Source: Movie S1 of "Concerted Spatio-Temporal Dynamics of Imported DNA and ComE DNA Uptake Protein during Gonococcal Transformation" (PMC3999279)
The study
The authors give fluorescently labelled DNA to living gonococci and follow single cells under the microscope, to study when and where DNA is taken up across the outer membrane and what happens to it in the periplasm.

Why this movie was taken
It is a real-time recording with short DNA fragments (300 bp, covalently labelled with Cy3). The strain lacks the minor pilin PilV (ΔpilV), a background already reported to take up more DNA than wild type and used here for its stronger signal. Most cells in these samples are diplococci (pairs of cocci). Left: brightfield. Right: Cy3 fluorescence, which reports the labelled DNA; the signal alone does not separate DNA bound outside from DNA taken up. Epifluorescence at 37 °C, 1 min between frames, 30 frames. The time of the first frame relative to DNA addition is not stated, and there is no scale bar. The caption cites Fig. 7a, but the text links this movie to Fig. 4a.

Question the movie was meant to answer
Does the Cy3 signal associated with the cell change during incubation with short DNA, how fast, and where?

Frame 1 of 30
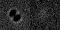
This gonococcus is a diplococcus, two daughter cocci still joined at the septum, and brightfield shows both lobes dark and distinct. Its envelope is the stage for DNA uptake. From other work, the type IV pilus machinery, including the PilT retraction motor and the outer-membrane secretin PilQ, is needed to bring double-stranded DNA across the outer membrane, with preference for fragments carrying the DNA uptake sequence, which the minor pilin ComP recognises (PMC3868556). In the periplasm, the DNA-binding protein ComE is thought to hold incoming DNA and stop it slipping back, acting as a ratchet (PMC8262900). One strand can then pass through ComA into the cytoplasm. Minor pilin PilV works against ComP (shown in meningococci, PMC3868556), so its loss should give a stronger signal.

The experiment asks whether 300 bp Cy3-DNA accumulates with the cell, how fast, and whether it spreads around the envelope or gathers at particular sites. Short fragments could load the periplasm quickly, and ComE capacity would probably set a ceiling.

At this first time point the pair already holds a little DNA: faint Cy3 stands above background over one coccus and the junction when averaged over a coccus-sized area, while the other coccus is barely distinguishable. No rim or focus can be made out. Binding or uptake has therefore probably begun before this frame, and since the time of DNA addition is unknown, it cannot be called time zero.

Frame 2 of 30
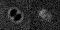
The diplococcus gathers DNA quickly: within a minute, Cy3 over the first coccus rises nearly threefold from its faint starting level, and the partner, almost blank before, reaches about half the first coccus's signal. The first coccus glows as a broad patch, with no single dominant focus and no bias to the septum. This suggests that fragments are collecting at many places around its envelope, although a clear rim cannot be resolved at this noise level.

A 300 bp fragment is only about 100 nm long, so each import could be brief. The build-up is then probably set by how often fragments meet and engage the uptake machinery, followed by ComE holding them in the periplasm. DNA stuck to the outer surface could look the same. The partners share a septum but have separate or separating periplasms, so they may load unequally; a small focus difference could also contribute. Later frames must show whether the rise and the asymmetry persist.

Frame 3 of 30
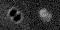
The diplococcus keeps loading DNA in both partners: Cy3 rises by about 40% over the first coccus and by about 80% over its partner in one minute. A second rise in a row makes steady accumulation more likely than flicker, and the surrounding medium stays dim, so the cell is concentrating the fragments.

The first coccus still leads. Its signal continues undimmed onto the junction and then steps down on the partner's side, to roughly two thirds of its own level. That fits two periplasms filling separately, since 300 bp fragments moving freely between them should even out. The leading coccus may simply have more active uptake complexes or more free ComE, though unequal surface binding or focus could also contribute.

Within the first coccus the signal is spread over the whole lobe, with no lasting focus; the small bright specks are at noise scale. This is what many entry sites would give, or a few sites feeding DNA that then spreads through the periplasm. There is no sign of a ceiling yet.

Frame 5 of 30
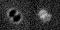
The diplococcus goes on gaining Cy3-DNA, but more slowly over its lobes and now unevenly. In two minutes each lobe brightens by only about a tenth, whereas the junction gains about 40%: a bright patch appeared there a minute ago and is now a broader, uneven band across the septal region. A septal bias, absent when loading was first obvious, is now developing.

Two neighbouring envelopes meet at the septum, so DNA in both periplasms could add up there, and blurred light from the two lobes would overlap. More active uptake complexes, local retention by ComE or DNA bound in the cleft could give the same pattern. DNA still covers both lobes, so it is not confined to one entry site. The finer specks and streaks change each minute and cannot be read as moving DNA clusters. The lead coccus stays ahead by the same proportion, with the partner at about two thirds of its signal, and a plateau cannot yet be called.

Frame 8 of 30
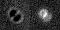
The diplococcus is now loading DNA mainly at the septum, while its lobes approach a ceiling. Over three minutes Cy3 at the junction climbs by about a quarter and becomes the brightest feature of the cell; the first coccus gains only a little and is flat for the last two minutes. Two adjoining envelopes seen edge-on would add their signals at the septum, but a fixed overlap should keep pace with the lobes, so extra local uptake or retention is possible. The band's brightest point shifts along the septum from minute to minute, so no fixed entry site can be named.

In the first coccus, Cy3 forms a faint, rough ring around a dimmer centre in these minutes, the rim only about 15% brighter than the middle. This hints that labelled DNA sits in the envelope, probably in the periplasm with ComE, rather than filling the cytoplasm. DNA bound to the outer surface would also give a rim, and the contrast is close to noise. The partner shows no reliable ring. It too gains modestly and keeps its share of roughly two thirds of the first coccus's signal.

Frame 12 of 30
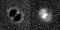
The diplococcus now concentrates its newly gained DNA mainly at the septum. The Cy3 band there thickens into a compact, intensely bright patch spanning the junction and gains almost a fifth in four minutes, while the first coccus shows little net gain and its partner only a modest one. If two overlapping envelopes were the whole cause, septum and lobes should brighten together, so that explanation alone is weaker. The septal periplasm may take up or retain more DNA. ComE could help by binding fragments and clustering with them: it is not visible here, but in this study's ComE-mCherry diplococcus movie it gathers into foci, one of them at the junction, when unlabelled DNA is given. DNA trapped in the external cleft remains possible.

The first coccus no longer shows a ring: its interior is mottled, so the earlier case for an envelope pattern there is weaker. Loading outside the septum appears close to a ceiling. The core of the septal patch is saturated in the display, so its gain is probably underestimated.

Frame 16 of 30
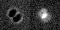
The diplococcus has stopped gaining DNA over its lobes but keeps its store at the septum, which still fills slowly. Cy3 over both cocci stays level or dips slightly across these four minutes. This strengthens the case for a ceiling outside the septum, perhaps because free ComE is running out. Photobleaching or a small focus drift could also offset slow continued loading.

The septal band stays in place every minute, stretched along the division plane, and it brightens by a few per cent as its intense part enlarges. A rising septum beside level lobes argues that bleaching or focus alone does not set the lobe plateau. Free 300 bp fragments should spread around a coccus this small well within minutes, so a lasting patch suggests DNA that is held there, probably by ComE, or steadily replaced by local uptake. DNA stuck in the external cleft would persist too. Its core is saturated in the display, so transfer of DNA from lobes to septum cannot be tested. The pair remains joined.

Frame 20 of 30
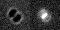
The diplococcus now holds its densest DNA as a bar along most of the septum, while loading over the lobes stays near its ceiling. The intense part of the Cy3 patch extends gradually along the division plane over these four minutes, but its width at half height along the septum hardly changes. The ends are therefore filling within an already septum-long band rather than DNA spreading outward from one point. A single fixed entry point that trapped DNA where it arrived would leave a spot, so fragments probably enter at several septal sites or spread along the septum before ComE holds them. A ring or a disc of DNA seen edge-on would both give this bar, as would DNA lodged in the external cleft. Display saturation flattens the core and makes the lengthening look larger.

The first coccus shows no net gain and is slightly dimmer at the end, and its partner stays at about 70% of it. An even glow over the partner, without a reliable rim, does not say whether its DNA is inside or outside the envelope. The partners remain joined.

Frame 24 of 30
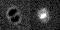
The diplococcus keeps its main DNA store fixed to the septum even as the cell turns. The pair holds its direction for the first minute and then rotates by about 20 degrees over the next three, bringing the partner more directly below the first coccus, and the Cy3 bar turns with it. DNA carried along with the division plane must be held by the cell, which fits fragments retained by ComE in the septal periplasm. DNA wedged in the external cleft would turn too, so its location remains unresolved. The turn is probably pilus-driven twitching or loose attachment to the surface.

The bar's outline varies from minute to minute without a trend, and its displayed brightness is level. Over the lobes Cy3 stays near its plateau, the partner slightly lower by the end, which supports a ceiling on loading there.

In the last minute the partner's septal side shows a notch. N. gonorrhoeae divides in alternating perpendicular planes that overlap in time (PMC12203958), so this could be an early new septum, but one noisy frame cannot establish that.

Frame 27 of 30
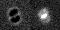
The diplococcus keeps its DNA store at the septum with little net change: over these three minutes the Cy3 bar stays along the division plane, its outline varying without lasting growth. The pair hardly turns any further, and the bar remains aligned with the gap between the cocci. This is what DNA held in the septal periplasm, probably by ComE, would do, but DNA lodged in the external cleft is not excluded.

In the first coccus, Cy3 again briefly outlines a dimmer interior, then becomes patchy. That lends modest support to the earlier envelope reading, with little labelled DNA in the cytoplasm. The partner ends with a slightly stronger haze along its outer side, but within its usual fluctuation, so the lobe plateau still stands.

The notch in the partner disappears within a minute and is only shallow when it returns, which weakens the earlier suggestion of a new septum. No separation of the pair is evident.

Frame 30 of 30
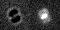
The diplococcus ends the movie with its DNA store still at the septum and close to steady. The Cy3 bar is no larger than in earlier minutes at this stage and changes by only a few per cent, though its core is saturated in the display, so slow late loading there could be hidden. The lobes show no clear further gain: the partner drifts up slightly to about its earlier maximum, within its usual fluctuation.

Overall, cell-associated DNA rises within minutes over both cocci and then levels off in the lobes, while the septum fills more slowly and ends more than twice as bright. That fits rapid uptake followed by retention on a limited pool of periplasmic ComE, though surface-bound DNA and bleaching remain alternatives without a DNase or ComE-mutant control.

The pair stays joined, but since the start its two centres have moved roughly a tenth or more further apart and the pale gap between them has become more continuous. That suggests growth with advancing septation, unless a slow focus change in brightfield explains it. The partner's septal side is smooth in the last two minutes, so the notch was probably not a new septum.

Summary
The gonococcus gathers DNA from the medium at its envelope. From other work, pilus retraction and the PilQ secretin bring fragments across the outer membrane, and ComE retains them in the periplasm (PMC8262900). Without PilV, uptake is stronger.

At the first frame (0 min on the movie clock), the diplococcus shows faint Cy3-DNA over one coccus and the junction. By 1 min DNA is clear over that coccus and present over its partner. Both lobes fill with a time constant of about 1.7 min and stay near a plateau from about 7 min. The septum fills more slowly, with an apparent time constant of about 4.5 min: an uneven band by 4 min, a compact, intense store by 11 min, and near-steady brightness from about 17 min. A faint rim in the first coccus at 5–7 min hints at an envelope location, but does not last. The septal store persists to 29 min and turns with the pair when it rotates about 20 degrees at 21–24 min. Limited periplasmic ComE could explain the plateau, and local uptake or retention the septal store. DNA trapped in the external cleft and photobleaching remain alternatives.

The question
The movie answers it partly. Cell-associated DNA clearly increases: faint in frame 1, it is evident over both cocci by frames 2–3. The lobes reach about nine tenths of their plateau by frames 5–6, the septum only by about frames 11–12. Frame 12 shows the strong septal concentration, and frames 24 and 30 show that it lasts. DNA therefore gathers over both lobes but most densely at the junction, at more than twice the lobe signal.

The true rate after DNA addition is unknown, since that time is not stated; running the early rise backward puts its start within about a minute before frame 1. Display saturation hides how much the septum gains later, so its time constant is probably underestimated. The movie cannot separate imported from surface-bound DNA, and it follows only one diplococcus. DNase treatment and uptake mutants would be needed.

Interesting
First, the septum keeps filling after the lobes level off (frames 7–18). Septal periplasm may favour uptake or retention, beyond simple envelope overlap. In the same study's ComE-mCherry diplococcus movie, ComE given unlabelled DNA also gathers into a lasting focus at the junction, so retention by ComE is plausible. I am confident of the enrichment, but not of its cause. DNase, a uniform envelope dye, and tagged ComE imaged with labelled DNA in the same cell, without saturation, would test it.

Second, the first coccus is brighter throughout, with its partner at about 60–80% from frame 3 to frame 30, yet both fill with nearly the same time constant. That looks more like unequal capacity, such as different amounts of free ComE, than unequal filling time. Confidence is moderate, because focus, cell size or surface binding could differ. By contrast, a companion 10 kbp movie starts from a single focus, loads one coccus far more than the other, and forms an obvious ring. Z-stacks of many pairs, with tagged PilQ and ComE, and photobleaching of one lobe would test this.

Third, the two cocci draw roughly 10–20% further apart from centre to centre over the movie, the gap between them becomes more continuous, and both look longer parallel to the septum by frame 30. This could be growth toward the next, perpendicular division together with late septation. Confidence is low, as the pair turned and focus may have changed. A membrane dye, tagged FtsZ and longer imaging would show whether division is advancing and whether septal DNA follows its stage.

